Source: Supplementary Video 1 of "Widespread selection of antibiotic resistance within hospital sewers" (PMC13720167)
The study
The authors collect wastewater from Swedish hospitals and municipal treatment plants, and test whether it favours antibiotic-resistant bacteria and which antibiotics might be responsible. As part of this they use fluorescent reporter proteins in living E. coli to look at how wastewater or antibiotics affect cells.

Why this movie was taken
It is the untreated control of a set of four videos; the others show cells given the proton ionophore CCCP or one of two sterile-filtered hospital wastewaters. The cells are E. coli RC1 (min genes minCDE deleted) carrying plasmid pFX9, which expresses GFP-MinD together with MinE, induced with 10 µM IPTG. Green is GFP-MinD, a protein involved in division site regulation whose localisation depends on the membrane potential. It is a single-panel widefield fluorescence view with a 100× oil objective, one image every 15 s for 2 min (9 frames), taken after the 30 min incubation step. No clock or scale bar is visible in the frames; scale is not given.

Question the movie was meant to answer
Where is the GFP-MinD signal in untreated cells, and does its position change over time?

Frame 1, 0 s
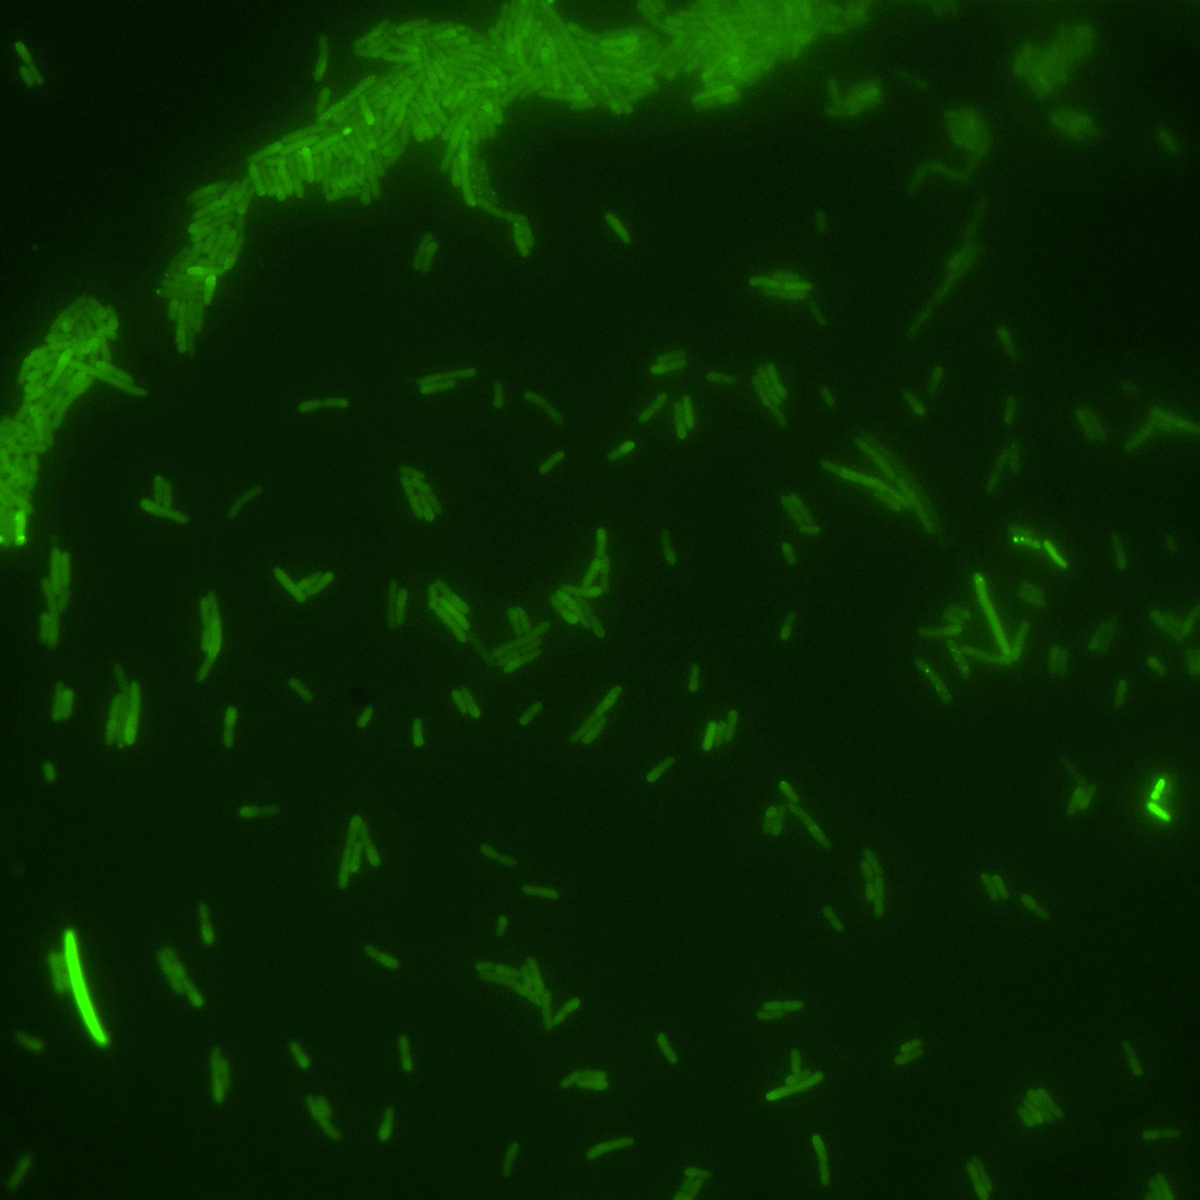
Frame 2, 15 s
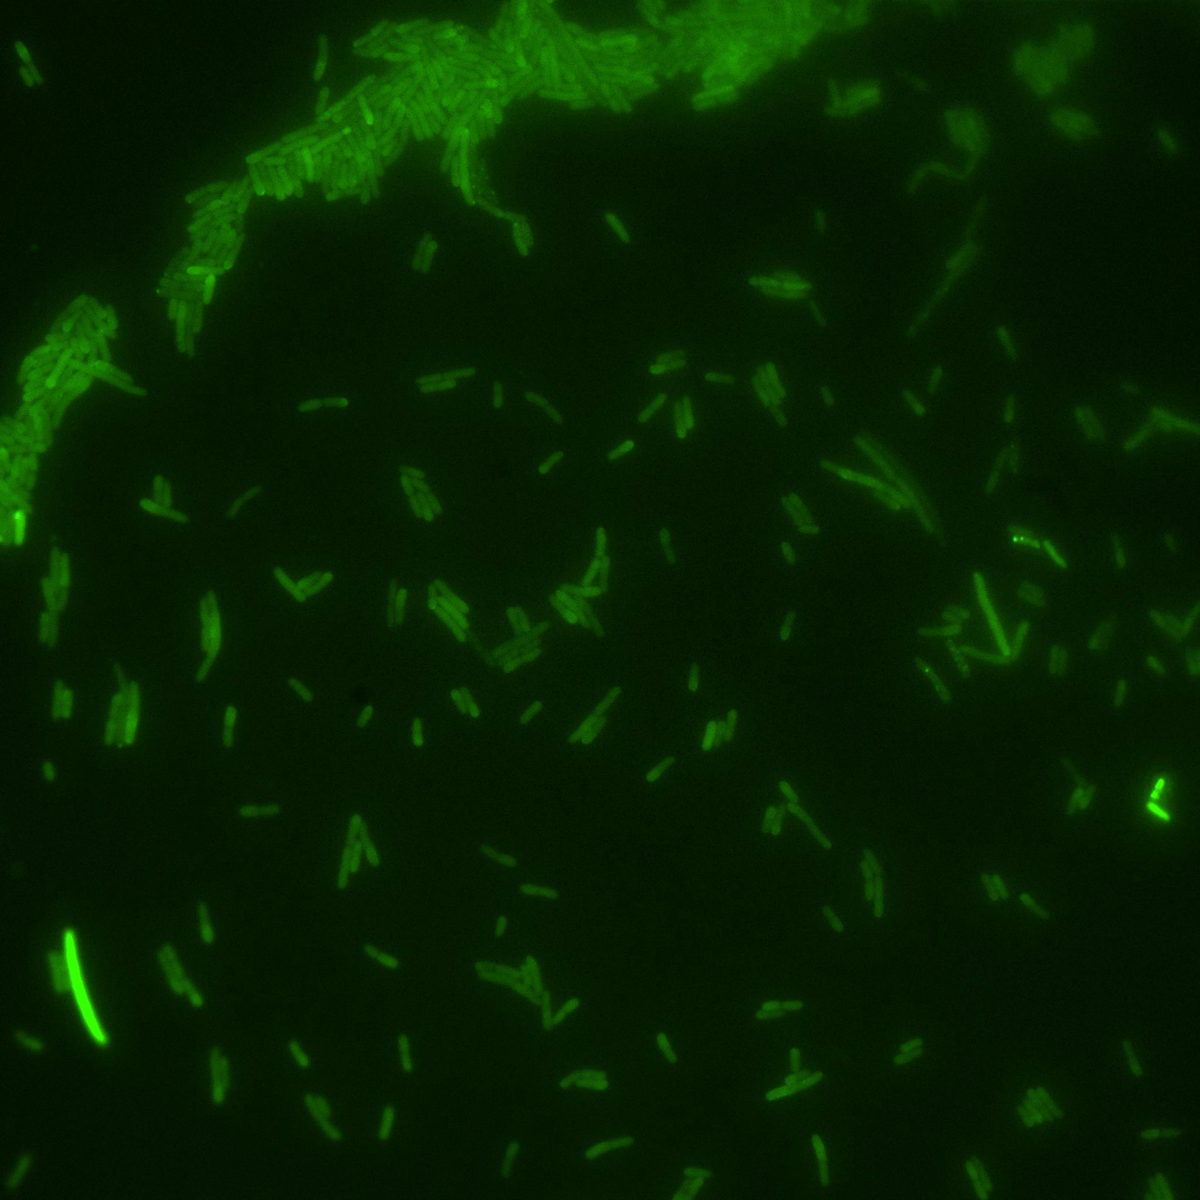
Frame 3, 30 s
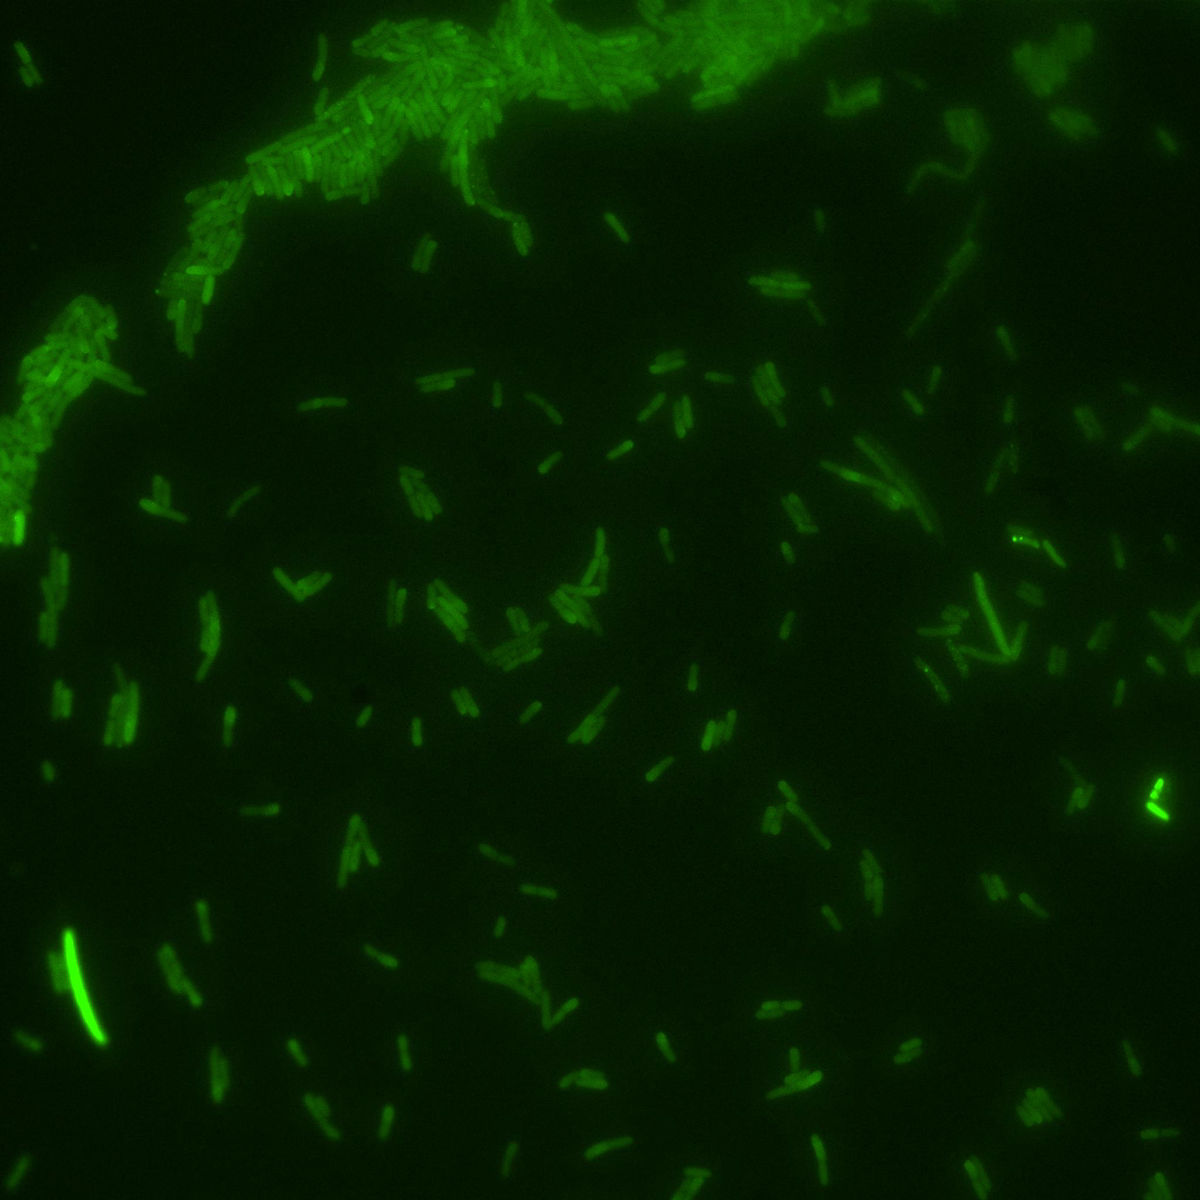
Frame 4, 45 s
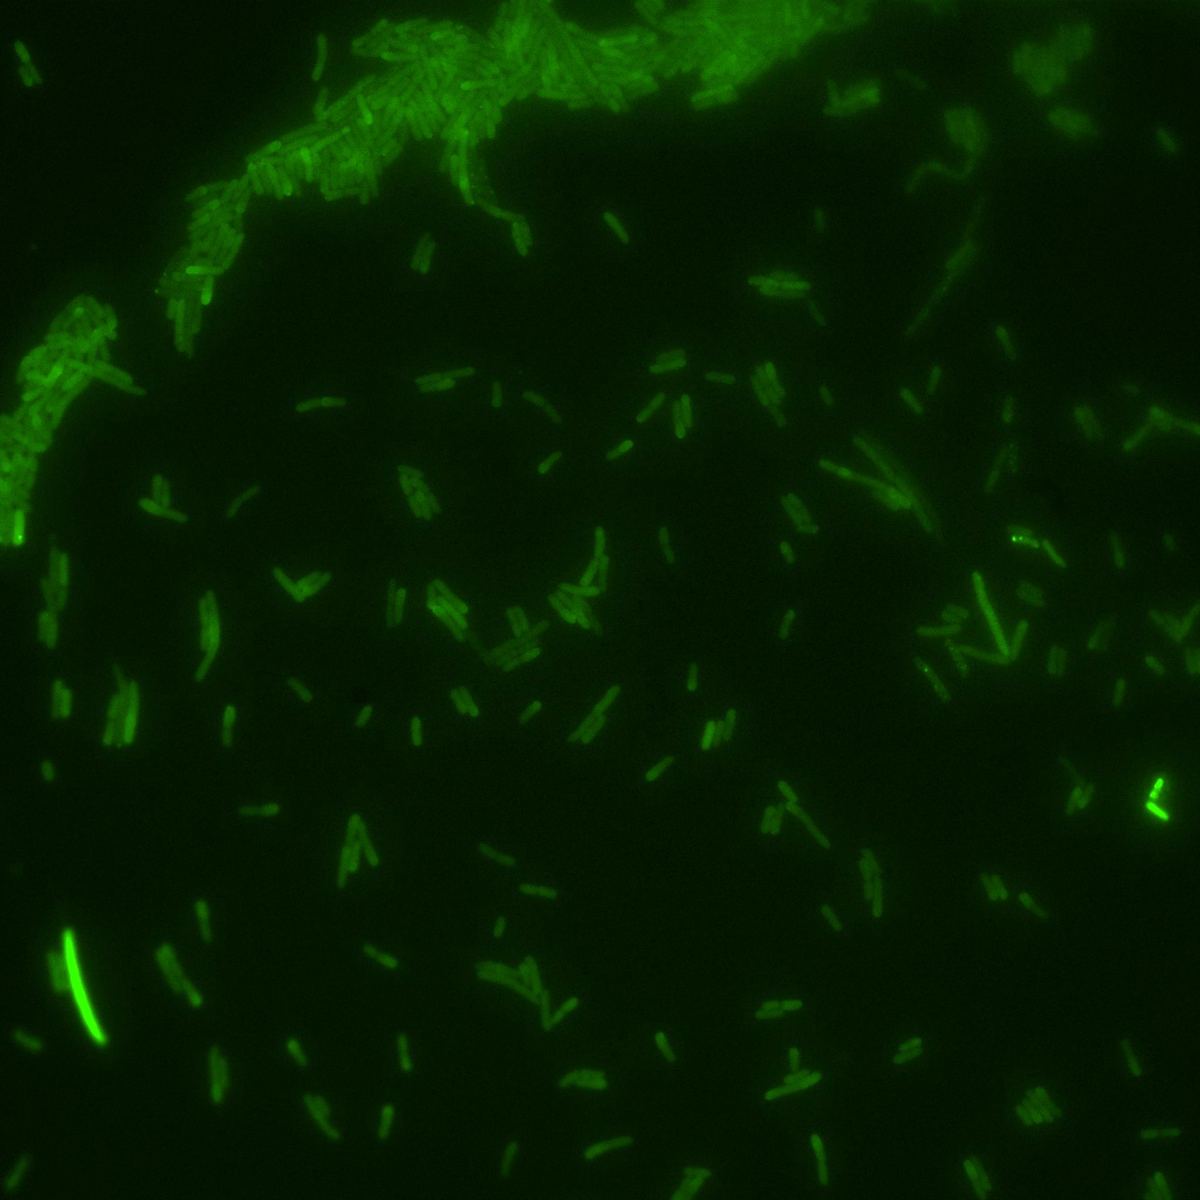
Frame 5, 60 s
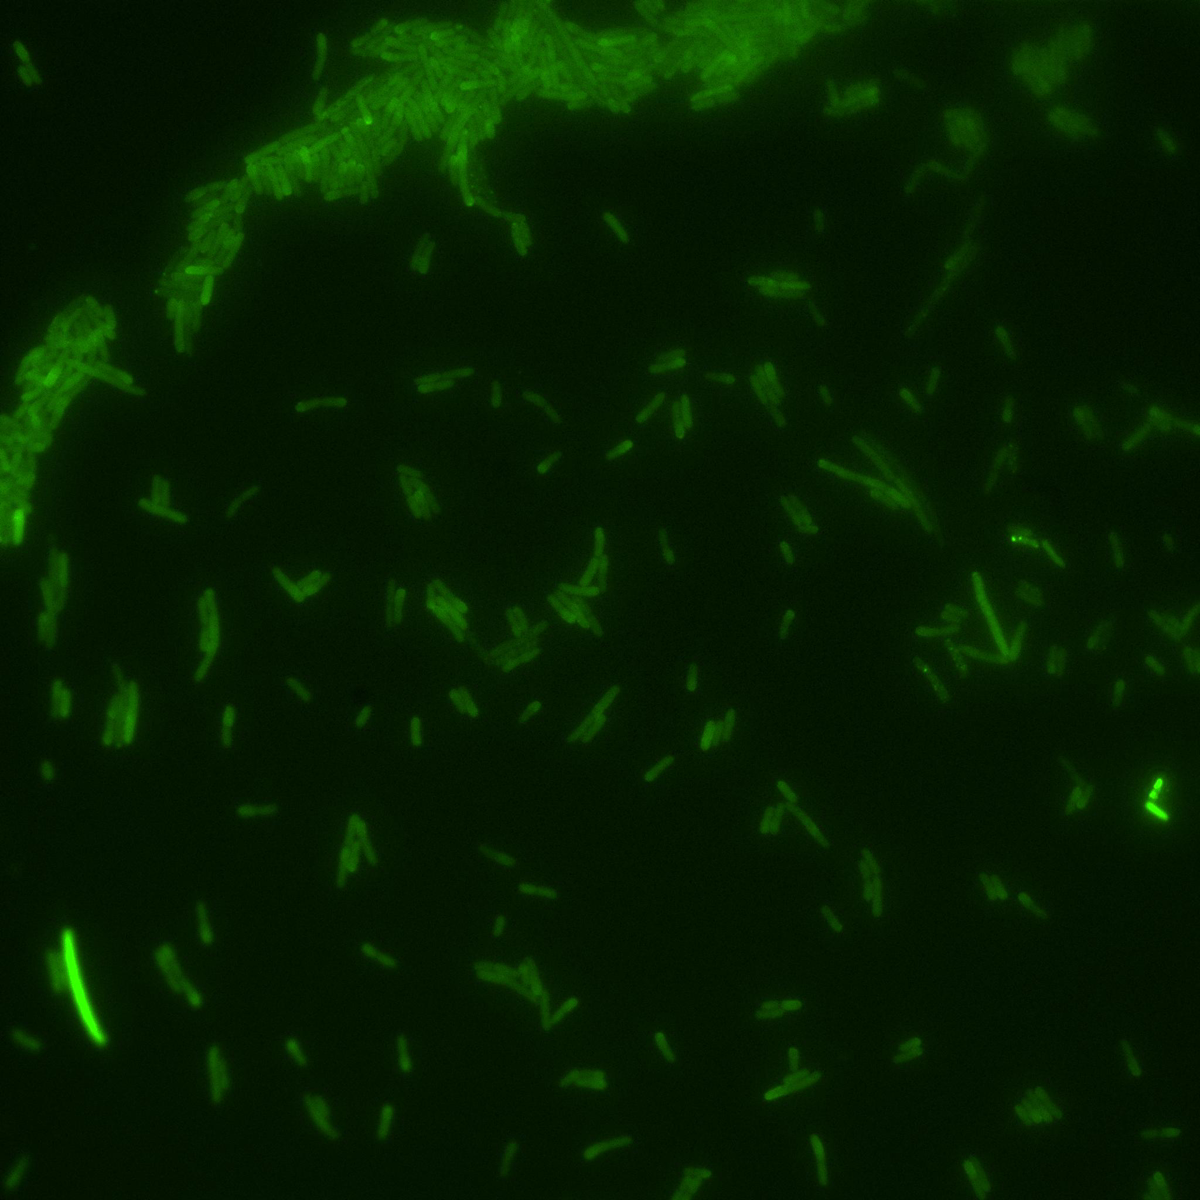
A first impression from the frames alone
Genetically identical untreated cells cycle MinD at very different rates, from about one reversal per 15 s to one per more than a minute. Seen: the raft-tip cell reverses at successive frames from 45 to 90 s. Other rods hold one end from 0 to 75 s before their first visible switch. In the notes' scoring, 38 of 45 rods changed ends, 17 of them only once. Established: the MinD:MinE ratio sets the period, and a loss of membrane potential disturbs MinD binding. Inference: plasmid copy number should change both proteins together, so the spread probably needs unequal MinE function, different ATP or membrane-potential states, or a difference in cell length or temperature. Some apparently slow cells may instead be fast cells sampled near a whole number of cycles. If potential is the cause, untreated cells would already differ in energisation, which matters for a control.

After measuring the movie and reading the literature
Untreated cells appear to flip MinD unevenly
In untreated E. coli a division-positioning protein flips between cell ends an uneven number of times from cell to cell in two minutes, but pictures every 15 seconds cannot tell steady fast and slow cells from irregular timing or from a faster rhythm sampled too slowly.

MinD in E. coli normally sweeps from one cell end to the other and back. The first reader saw untreated sister cells doing this at very different rates. The tests that would settle this, images every 1-3 s at known temperature with potential and MinE measured, cannot be run here.

What is seen holds up in part. After drift correction, 34 of 42 isolated rods changed ends within two minutes, from one to five times, and 15 of 42 held one end for at least 75 s. No reversals were found in 36 CCCP-treated rods, so noise, bleaching and drift do not create them. Both wastewater movies show uneven counts too. The fast extreme is weaker than reported: none of the 42 rods reversed on three consecutive frames. It rests on one crowded cell at the raft tip, which does appear to alternate from 45 s onward, though in a wider measuring box it failed my own scoring threshold.

Uneven counts are not the same as different rates. One exact regular period fits badly. But identical cells whose dwell times are irregular fit the control counts almost as well as cells that truly differ, -46.85 against -45.28 in log-likelihood. A fast 13.5 s rhythm with 6% spread, sampled every 15 s, is also close at -47.9, and the same plasmid has been reported at about 20 s. The wastewater movies favour real differences by about two log units. So the control movie alone cannot show that cells have different periods.

The proposed causes are untested. Reversal number in the control was unrelated to length or GFP. Longer cells reversed more often in HWW1 but not in the control or HWW2. MinE, ATP and potential were not measured.

The control may also not be steady: 19 reversals fell before the midpoint and 36 after (p=0.0017). This is post hoc and in one movie; raw sign changes rose less (31 to 43), and CCCP movement rose slightly as well. Warming after mounting would fit, as an inference. It did not remove the spread needed in simulation.

The source paper reports clear oscillation only; Supplementary Fig. 5 shows snapshots and no periods were found. Cell-to-cell variation in MinD period is already in print (PMC2749335; PMC11613459). The uneven counts are therefore real, of a known kind, and their width and cause cannot be told from this movie.

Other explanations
1. Aliasing of a fast rhythm with modest spread. For: about 20 s published with pFX9; -47.9 against -45.3. Against: slightly worse fit; the raft-tip cell needs another period. About 35% as main cause of the apparent width.
2. Identical cells with irregular dwells. For: -46.85 in the control, nearly as good as real differences; gaps within one rod vary 15-45 s, though that is at the sampling limit. Against: fits HWW movies worse. About 30% as main cause in the control.
3. The whole field speeding up, e.g. warming after mounting. For: control trend p=0.0017; stage drift also decays; a 6 C jump roughly halves the period (review). Against: raw sign changes rise less; no significant trend in HWW; adding a speed-up did not reduce the spread needed; the microscope had an incubation chamber and temperature is not given. About 30% as a contributor.
4. Cell length, including stochastic switching in short cells. For: HWW1 rho 0.65, p=0.003 (19 rods). Against: control -0.04, HWW2 0.02; 7% of control rods under 24 px; pixel size unknown. About 15%.
5. MinD:MinE imbalance. For: known to set the period. Against: no relation to GFP; MinE unseen. Untested.
6. Unequal membrane potential. No dye; CCCP disperses the signal and gives no slow polar pattern. Untested, about 5%.
7. Drift, bleaching, noise, clipping. Against: drift corrected; control GFP falls 18%, CCCP 37%, HWW 42-45%, yet CCCP gives no reversals. Under 3%.

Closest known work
Nearest: PMC2749335, opened. It reports that MinD-GFP period differs between bacteria in the same conditions by more than the within-cell error, "significant cell-to-cell variability", widened by cations. Same phenomenon, with proper per-cell fits; different strain. Nothing firm is left as new; only the apparent width and the unconfirmed speed-up differ.
PMC11613459, opened: periods 37-66 s and 41-99 s in two media, 59 +/- 9 s in one; more regular in longer cells; describes stochastic switching below 2.7 um. Same kind, much narrower.
PMC3793866, opened: pFX9 in BW25113 tnaA cells, about 20 s, stopped by indole; no spread in the passages read.
PMC10369030, opened: review, 40-120 s, with strain, MinD/MinE ratio, temperature and antibiotics as causes of variation.
PMC10504268, opened: no period spread in passages returned. PMC7276532, opened: no match. PMC1636269 not available.

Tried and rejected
Length, GFP and vertical position did not explain control reversal counts. Horizontal position did in all rods (rho -0.40, p=0.01) but only weakly in oscillating rods (p=0.09) and not with normalised movement (p=0.52). Sinusoid fits piled up at the 300 s limit and were not used as periods. One exact period, with or without aliasing, rejected. Speed-up alone as cause of the spread rejected. Aliasing with modest spread and identical cells with irregular dwells could not be rejected.

